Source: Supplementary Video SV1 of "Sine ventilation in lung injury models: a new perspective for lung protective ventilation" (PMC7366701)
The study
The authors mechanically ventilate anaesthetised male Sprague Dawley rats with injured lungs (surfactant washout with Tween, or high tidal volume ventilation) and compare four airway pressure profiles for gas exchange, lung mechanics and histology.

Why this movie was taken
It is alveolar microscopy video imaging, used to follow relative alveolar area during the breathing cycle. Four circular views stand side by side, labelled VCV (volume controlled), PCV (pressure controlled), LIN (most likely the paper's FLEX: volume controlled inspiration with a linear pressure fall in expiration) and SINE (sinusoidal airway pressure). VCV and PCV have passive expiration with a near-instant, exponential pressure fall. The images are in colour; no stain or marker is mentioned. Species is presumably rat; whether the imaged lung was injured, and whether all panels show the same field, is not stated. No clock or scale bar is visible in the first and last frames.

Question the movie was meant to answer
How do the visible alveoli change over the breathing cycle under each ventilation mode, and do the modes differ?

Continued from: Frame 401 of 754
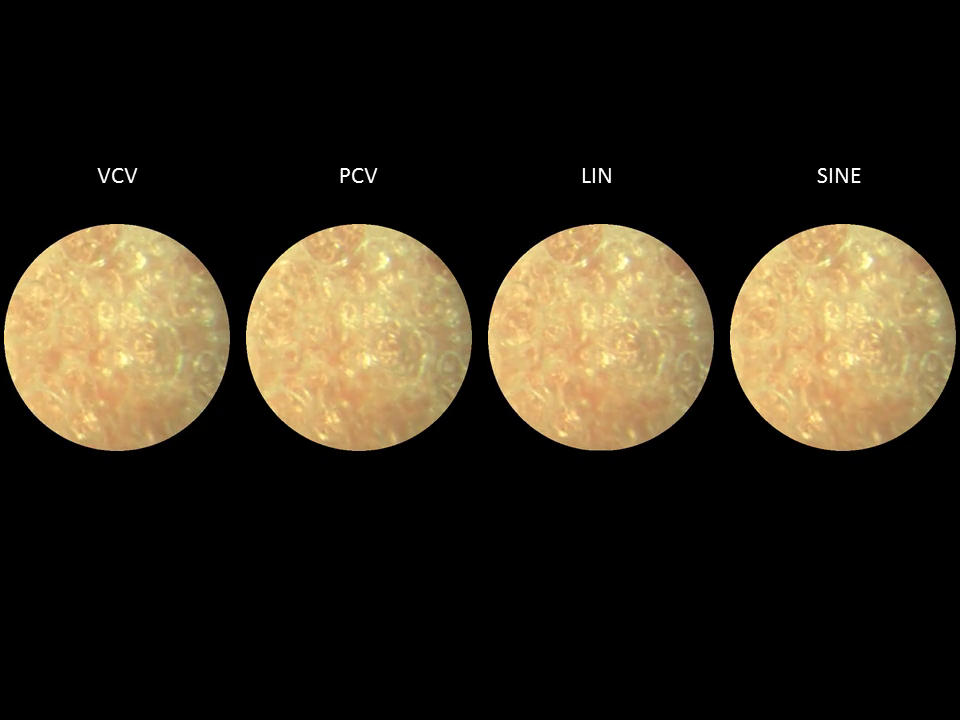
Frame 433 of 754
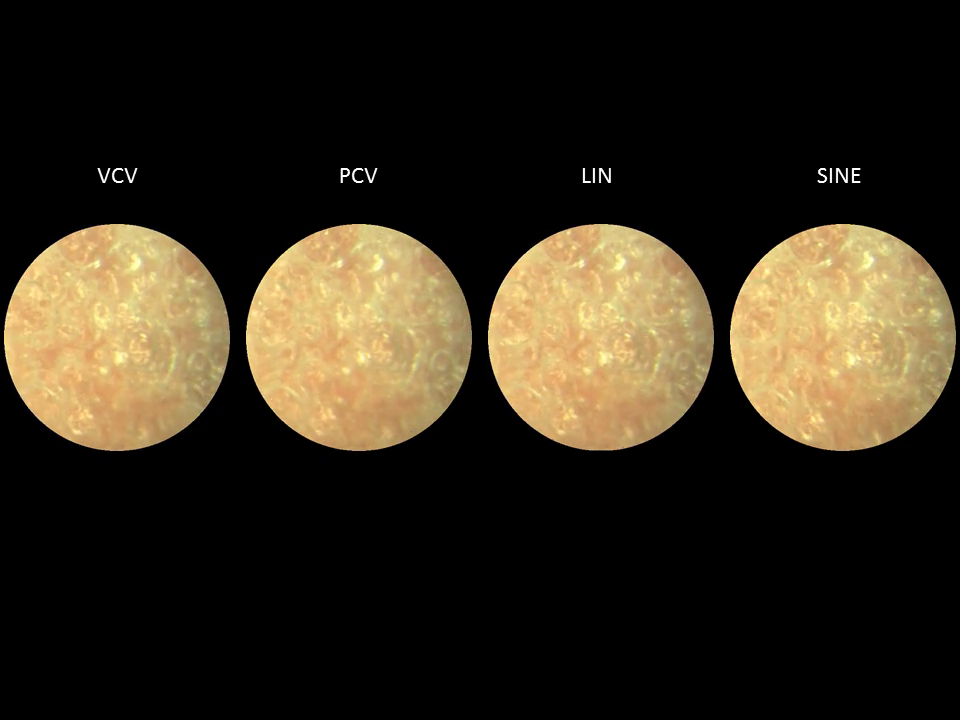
The lung completes its exhalation and begins another breath. By frame 412 recoil has returned VCV, PCV and SINE tissue to rest. LIN tissue keeps about 30% of its expansion then, a fifth at frame 417 and none by about frame 422, fitting a controlled pressure fall.

SINE alveoli then barely change until frame 428. The ring-like alveolus and curved wall persist through this pause, so there is no sign of these airspaces progressively closing while pressure is low, though the pause is probably too brief to exclude slower collapse. By frame 433 SINE has filled rapidly and clearly leads the other modes, having overtaken VCV and LIN within the last frame or so of the breath.

As SINE fills, the cluster-to-ring gap widens by about 7%, the curved wall becomes more complete and the cup-shaped outline above the ring reappears. These changes go together with expansion of the whole field, which favours stretch of open airspaces, but focus or magnification could still contribute.

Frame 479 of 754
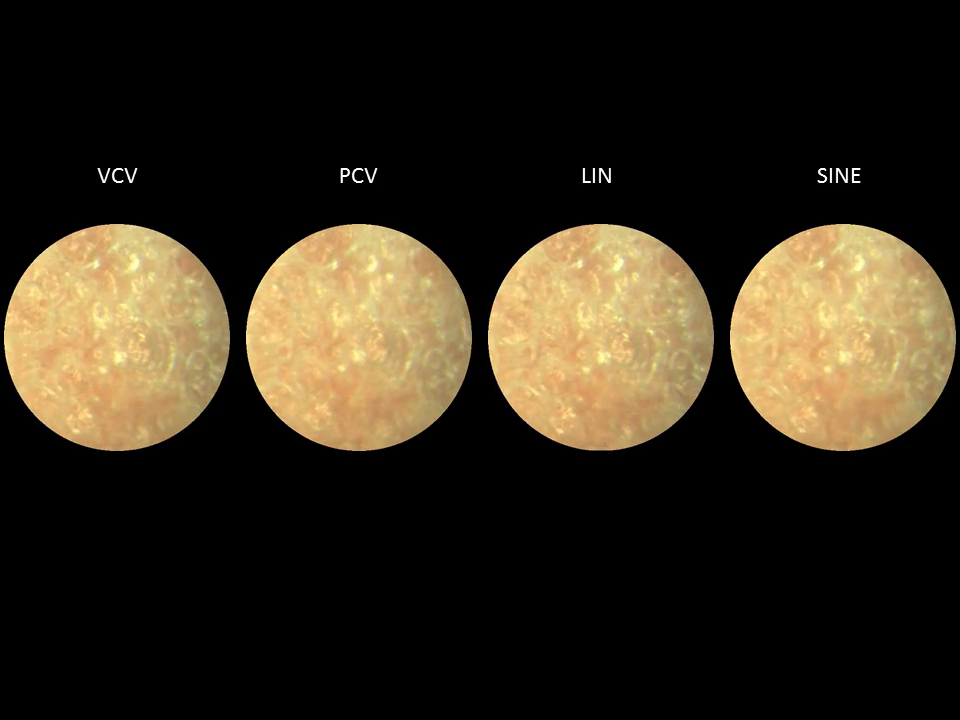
The lung completes another breath and starts the next. All four views reach near-full inflation around frame 441. By frame 448 PCV is still held open, VCV and SINE have lost about a fifth of their expansion and LIN a quarter. Elastic and surface forces then return VCV, PCV and SINE tissue to within a tenth of rest by frame 456, a fast recoil. LIN tissue still holds nearly half its expansion then and a fifth at frame 464, and is settled by frame 471, as expected if airway pressure paces its emptying.

In SINE, the cup-shaped outline above the ring-like alveolus fades as recoil begins, while the curved wall and ring persist through rest. The field as a whole gives up the roughly 18% of area it gained, so open airspaces probably shrink by stretch being released, with magnification still possible.

By frame 479 SINE has regained only about a third of its expansion and trails VCV and LIN, whereas it led at frame 433. Frame 479 falls about one frame earlier in the breath, just before SINE's very steep rise, so both observations fit one filling curve.

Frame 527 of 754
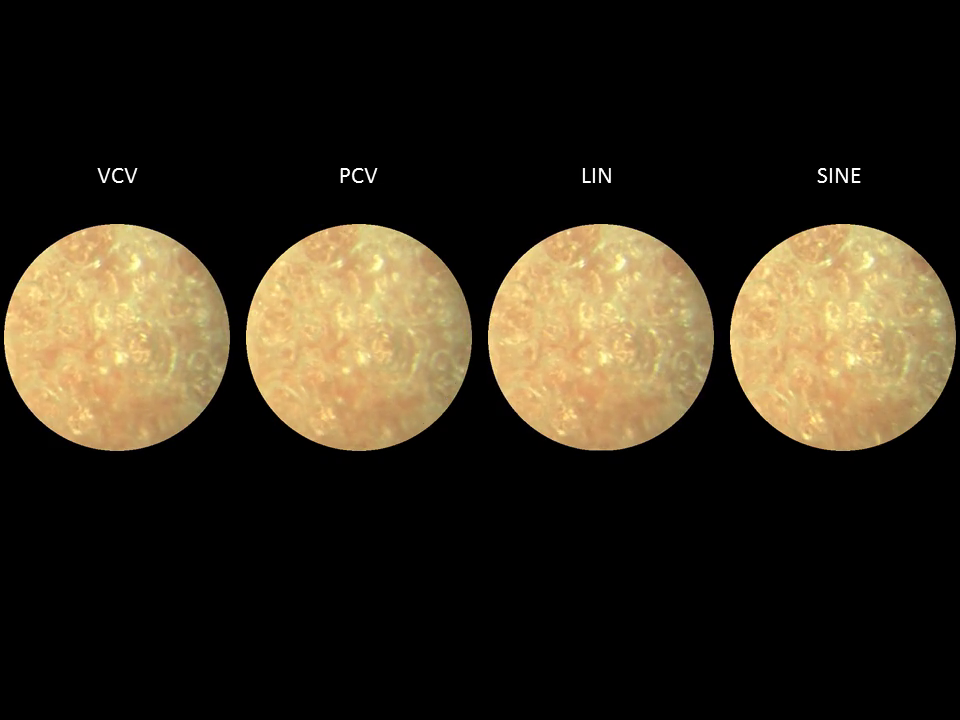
The lung completes another breath and begins the next. At frame 487 PCV, SINE and LIN alveoli are within a tenth of full inflation and VCV is still filling. By frame 495 LIN has given up a quarter of its expansion while PCV is still held. By frame 503 elastic and surface forces have carried VCV, PCV and SINE tissue most of the way to rest. LIN tissue still holds almost half its expansion then and a fifth at frame 511, and joins the others by about frame 516.

In SINE, the cluster-to-ring gap widens by several percent and the cup-shaped outline reappears, then both reverse. The ring and curved wall persist through rest, favouring airspaces that stay open.

By frame 527 SINE clearly leads the refilling, as it did at frames 433 and 245, which lie two and six breaths earlier. Frames one step earlier in the breath show it behind. The same steep rise, seen at slightly different moments of a repeating clip, accounts for all of these; a constant timing offset would shift SINE's curve without changing its steepness.

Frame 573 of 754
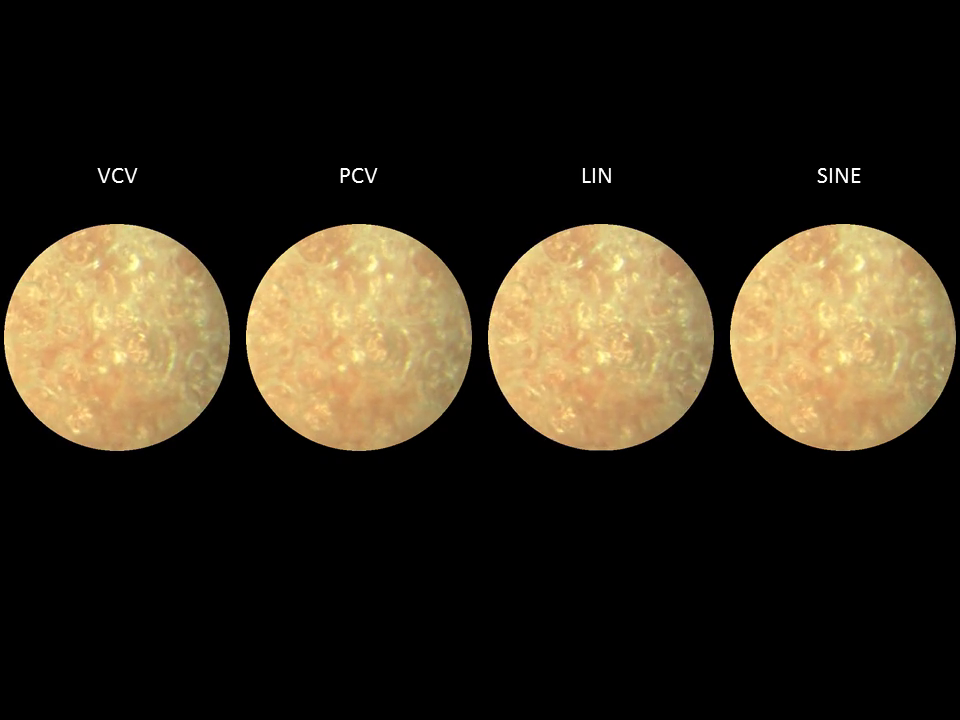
The lung completes another breath and begins the next. All four views are near full inflation at frame 535; by frame 542 LIN alveoli have lost a quarter of their expansion, while PCV alveoli are still held open. By frame 550 elastic and surface forces have carried VCV, PCV and SINE tissue almost to rest, but LIN keeps nearly half its expansion. LIN still holds a fifth at frame 558 and settles by about frame 563, so its slower emptying differs in course without a different endpoint.

In SINE, the curved wall and ring-like alveolus persist through rest, again arguing that these airspaces do not close. Landmarks a tenth farther apart at full inflation come back together, so septal stretch is a real share of the motion, not a small addition to tissue sliding.

By frame 573 VCV and LIN alveoli have regained about two fifths of their expansion, SINE about a third and PCV only about a sixth. PCV is the mode that starts latest, as its tissue waits and then expands in one step; SINE is just short of its steep rise.

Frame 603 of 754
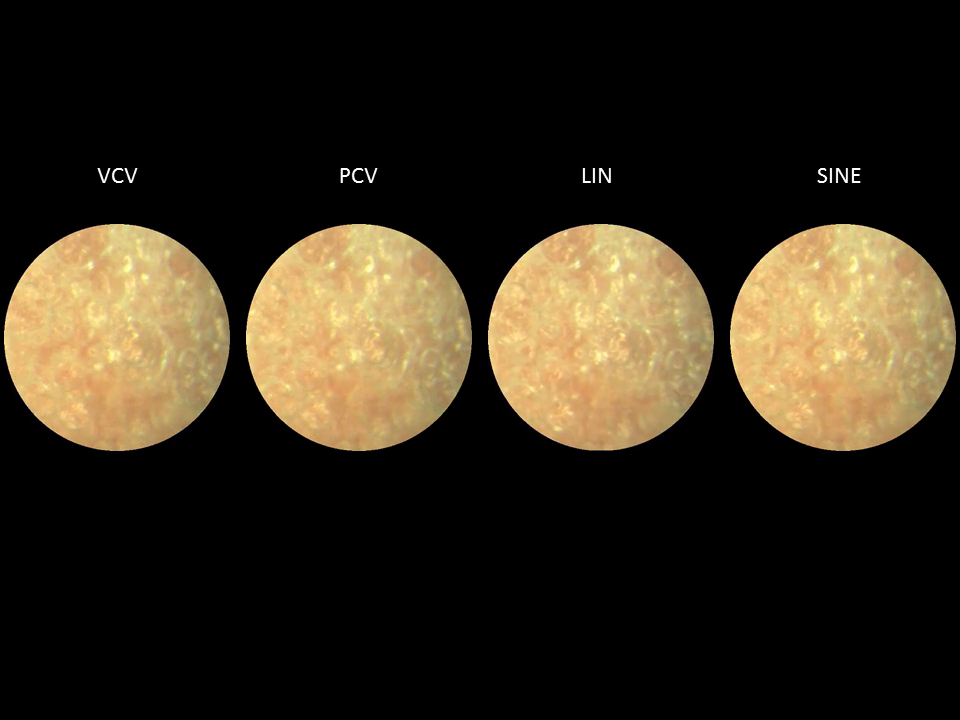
The lung fills and then empties. At frame 578 PCV and SINE alveoli are almost fully expanded, whereas VCV and LIN have reached only about three fifths to two thirds, as expected when volume is delivered steadily instead of by a quick pressure rise. All four are near full at frame 583. LIN has lost a fifth by frame 588, while VCV and PCV remain full. Elastic and surface forces carry VCV and PCV tissue to rest by frame 598, and SINE almost so, while LIN still holds over a third. At frame 603 only LIN is still expanded, by about a quarter of its range.

In SINE, the gap between central cluster and ring-like alveolus is already at its widest, about 7%, by frame 578 and narrows slowly to frame 588. Both landmarks then retreat, fastest between about frames 590 and 596 and more slowly near rest, so emptying decelerates as pressure or elastic recoil runs down. The septa between them seem to shorten together with the rest of the field. The cup-shaped outline fades meanwhile, but the ring and curved wall persist.

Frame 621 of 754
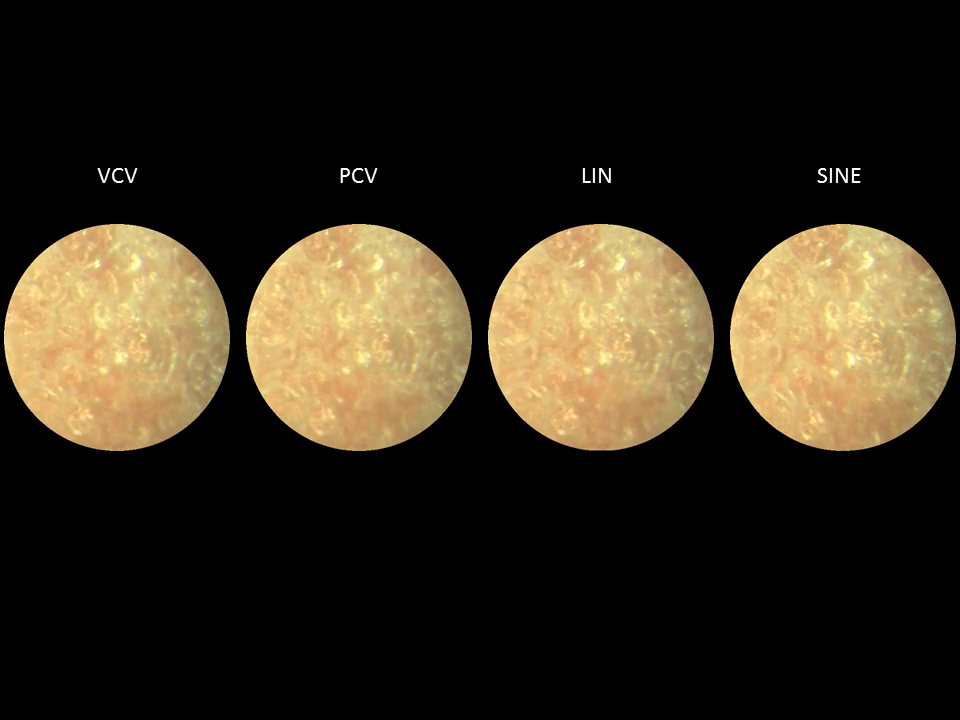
The lung rests between breaths, then refills abruptly. VCV, PCV and SINE alveoli barely change from frame 603 to 615, while LIN alveoli lose their last quarter of expansion by about frame 610 and reach the same resting state. LIN therefore has only a few frames of true end-expiratory rest, whereas the passive modes stay at their lowest volume for much longer. In SINE, the curved wall and ring-like alveolus persist throughout this pause, showing no progressive closure at low airway pressure, at least over so short a time.

Around frame 617 VCV and LIN tissue has begun to move, SINE only slightly and PCV not at all. By frame 621 all four have expanded and SINE clearly leads, with about four fifths of its range against about half. A fixed recording offset alone wouldn't readily produce this change of order within one breath; a very steep SINE rise would.

As SINE fills, the cluster-to-ring gap widens by about 7%, with the ring moving farther than the cluster and only slightly farther than the curved wall. The septa inside the wall probably stretch, but magnification or tilt could contribute.

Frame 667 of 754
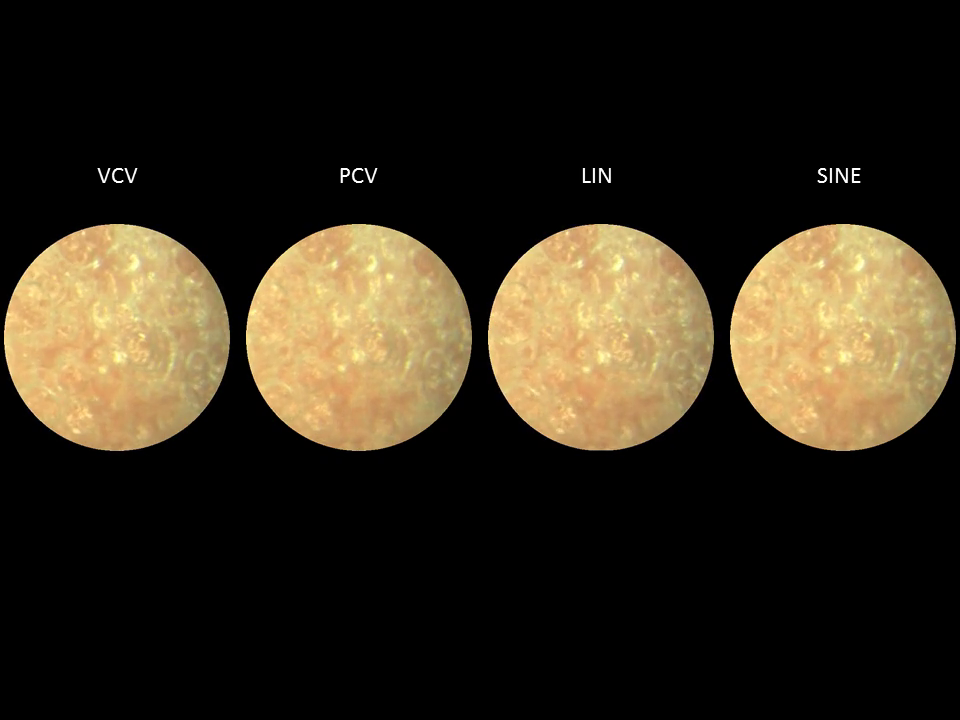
The lung completes another breath and starts the next. All four views are near full inflation at frame 629; by frame 636 LIN has given up a quarter of its expansion and VCV and SINE about a fifth. By frame 644 elastic and surface forces have carried VCV, PCV and SINE tissue almost to rest. LIN tissue holds nearly half its expansion then, a fifth at frame 652 and none by frame 659, consistent with a controlled pressure fall pacing its recoil.

In LIN, the central cluster, curved wall and ring-like alveolus slide back together, but not rigidly. The gap between cluster and ring, about 8% wide of its resting length at full inflation, narrows steadily to zero, and the whole field loses the 17-19% of area it gained. The ring itself keeps its size, so the shortening lies mostly in the tissue inside the curved wall. Both outlines persist at rest, with no sign of closure.

By frame 667 filling has resumed, with SINE slightly behind VCV and LIN, and PCV furthest behind, as at the same stage of the breath at frame 573. SINE's slow start and PCV's late step are therefore features of the recorded breath.

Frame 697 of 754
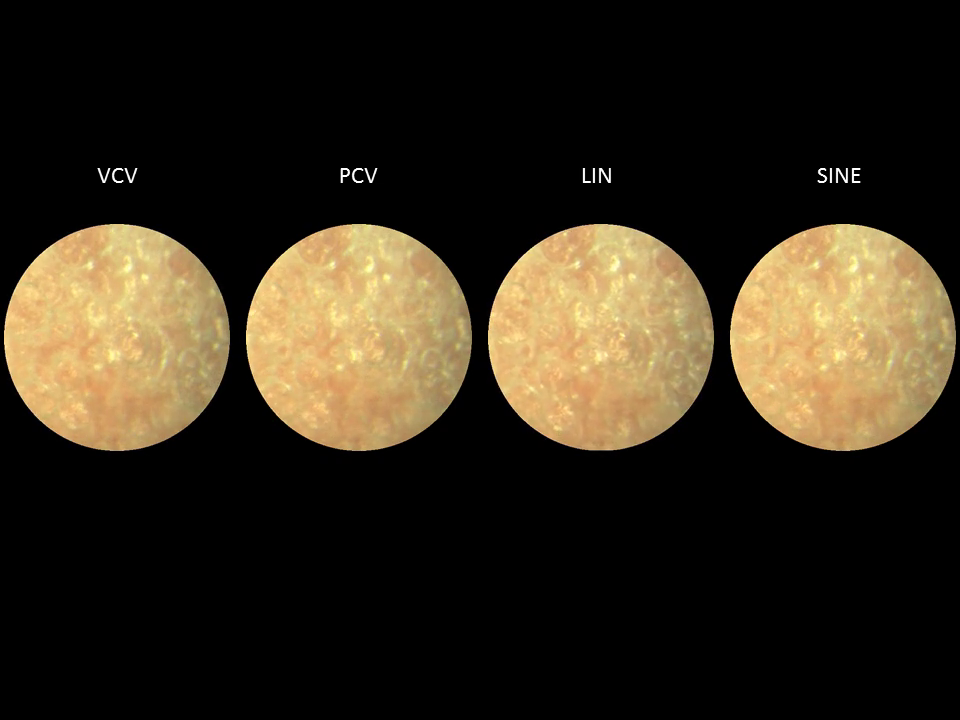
The lung finishes filling and empties again, with VCV alveoli recoiling fastest. At frame 672 PCV and SINE are almost full, but VCV and LIN have reached only about three fifths to two thirds. By frame 682 VCV and PCV are full, whereas SINE has begun to ease back and LIN has lost a fifth. By frame 687 VCV tissue has clearly slipped back to about a sixth of its expansion while PCV, LIN and SINE keep roughly two fifths to three fifths. This is the same sequence as at frame 311 and fits a sudden pressure release, though in a replayed breath it is the same observation. PCV and SINE have largely followed by frame 692. LIN still holds about a quarter at frame 697.

In SINE, tissue slides back in large steps just after frame 684 and then in shrinking ones. A sinusoidal pressure flattening toward its minimum could do this, but so could passive recoil. The cup-shaped outline fades by frame 692, while the curved wall and ring-like alveolus persist. The cluster-to-ring gap closes by about 6% as the field contracts, consistent with septa shortening.

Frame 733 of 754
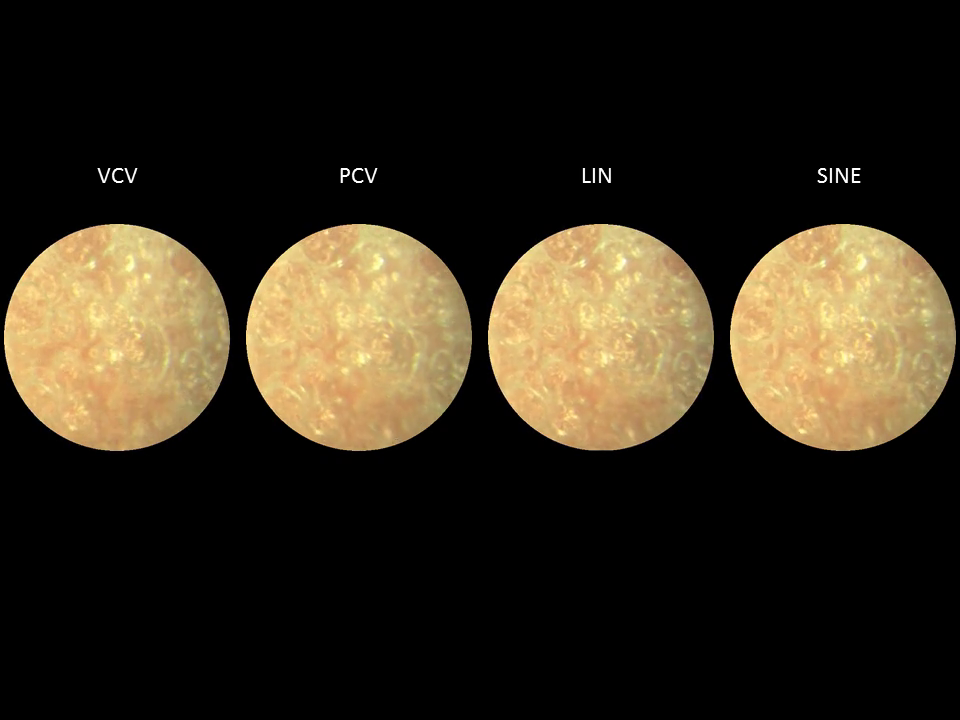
The lung rests, then fills and begins to empty its last breath, with VCV alveoli again recoiling fastest. LIN tissue has almost joined the others by frame 703, and all four modes are near rest until frame 709. By frame 715 SINE clearly leads the refilling. PCV and SINE are essentially full by frame 721, with LIN close behind and VCV last, and all remain well inflated at frame 727. By frame 733, only six frames later, VCV tissue has slipped most of the way back. SINE keeps over two fifths of its expansion, PCV just over half and LIN about three fifths. This fits a sudden pressure release in VCV, with PCV's release coming a few frames later.

In VCV, the cluster-to-ring gap widens by roughly a tenth and then closes. Most of the change lies between cluster and curved wall, so that airspace's septa probably stretch and recoil, although magnification could contribute. The cup-shaped outline comes and goes, but ring and wall persist at rest, again arguing against closure.

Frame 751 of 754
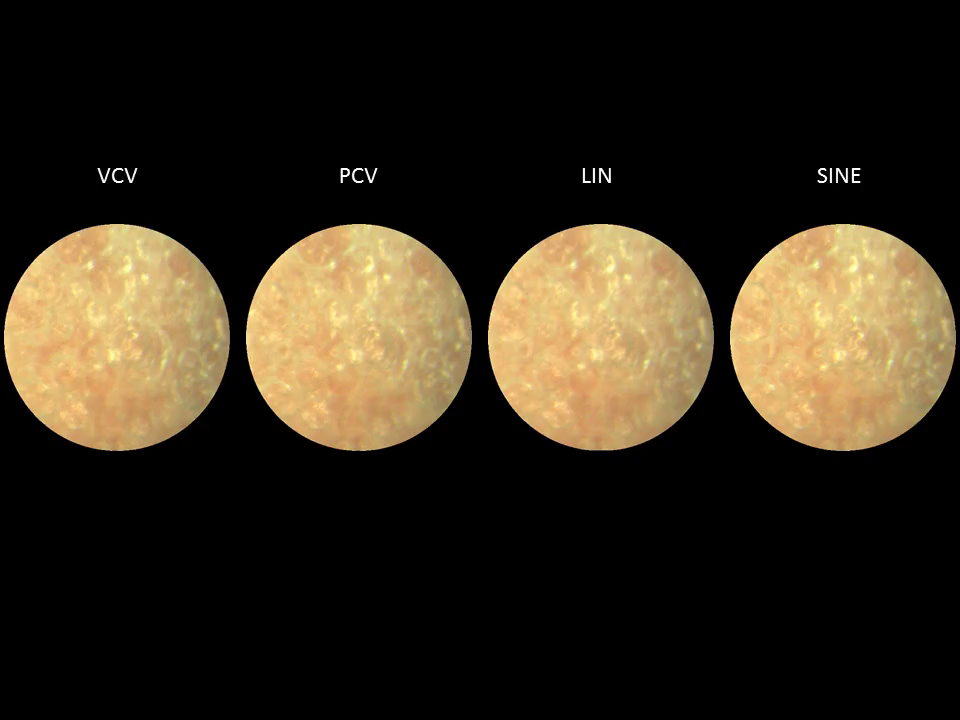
The lung finishes its exhalation, and LIN alveoli are the last to recoil. VCV and PCV tissue is within about a tenth of rest at frame 736, SINE follows by about frame 740. LIN alveoli give up their expansion almost linearly: about half remains at frame 736, 30% at frame 742, a fifth at frame 745, an eighth at frame 748 and none at frame 751, when all four modes are at rest. Steady shrinkage without a late collapse fits airway pressure opposing recoil evenly through expiration.

In LIN, the gap between cluster and curved wall also narrows gradually throughout, so the septa there probably shorten in step with the rest of the field. Outlines soften most near the end, likely as the tissue leaves focus. The ring fades but stays traceable.

Over about sixteen breaths that retrace one another too exactly to be separate breaths, the modes differ visibly in how fast airspaces fill and how long they stay expanded, not in their resting state; I see no clear recruitment or collapse.

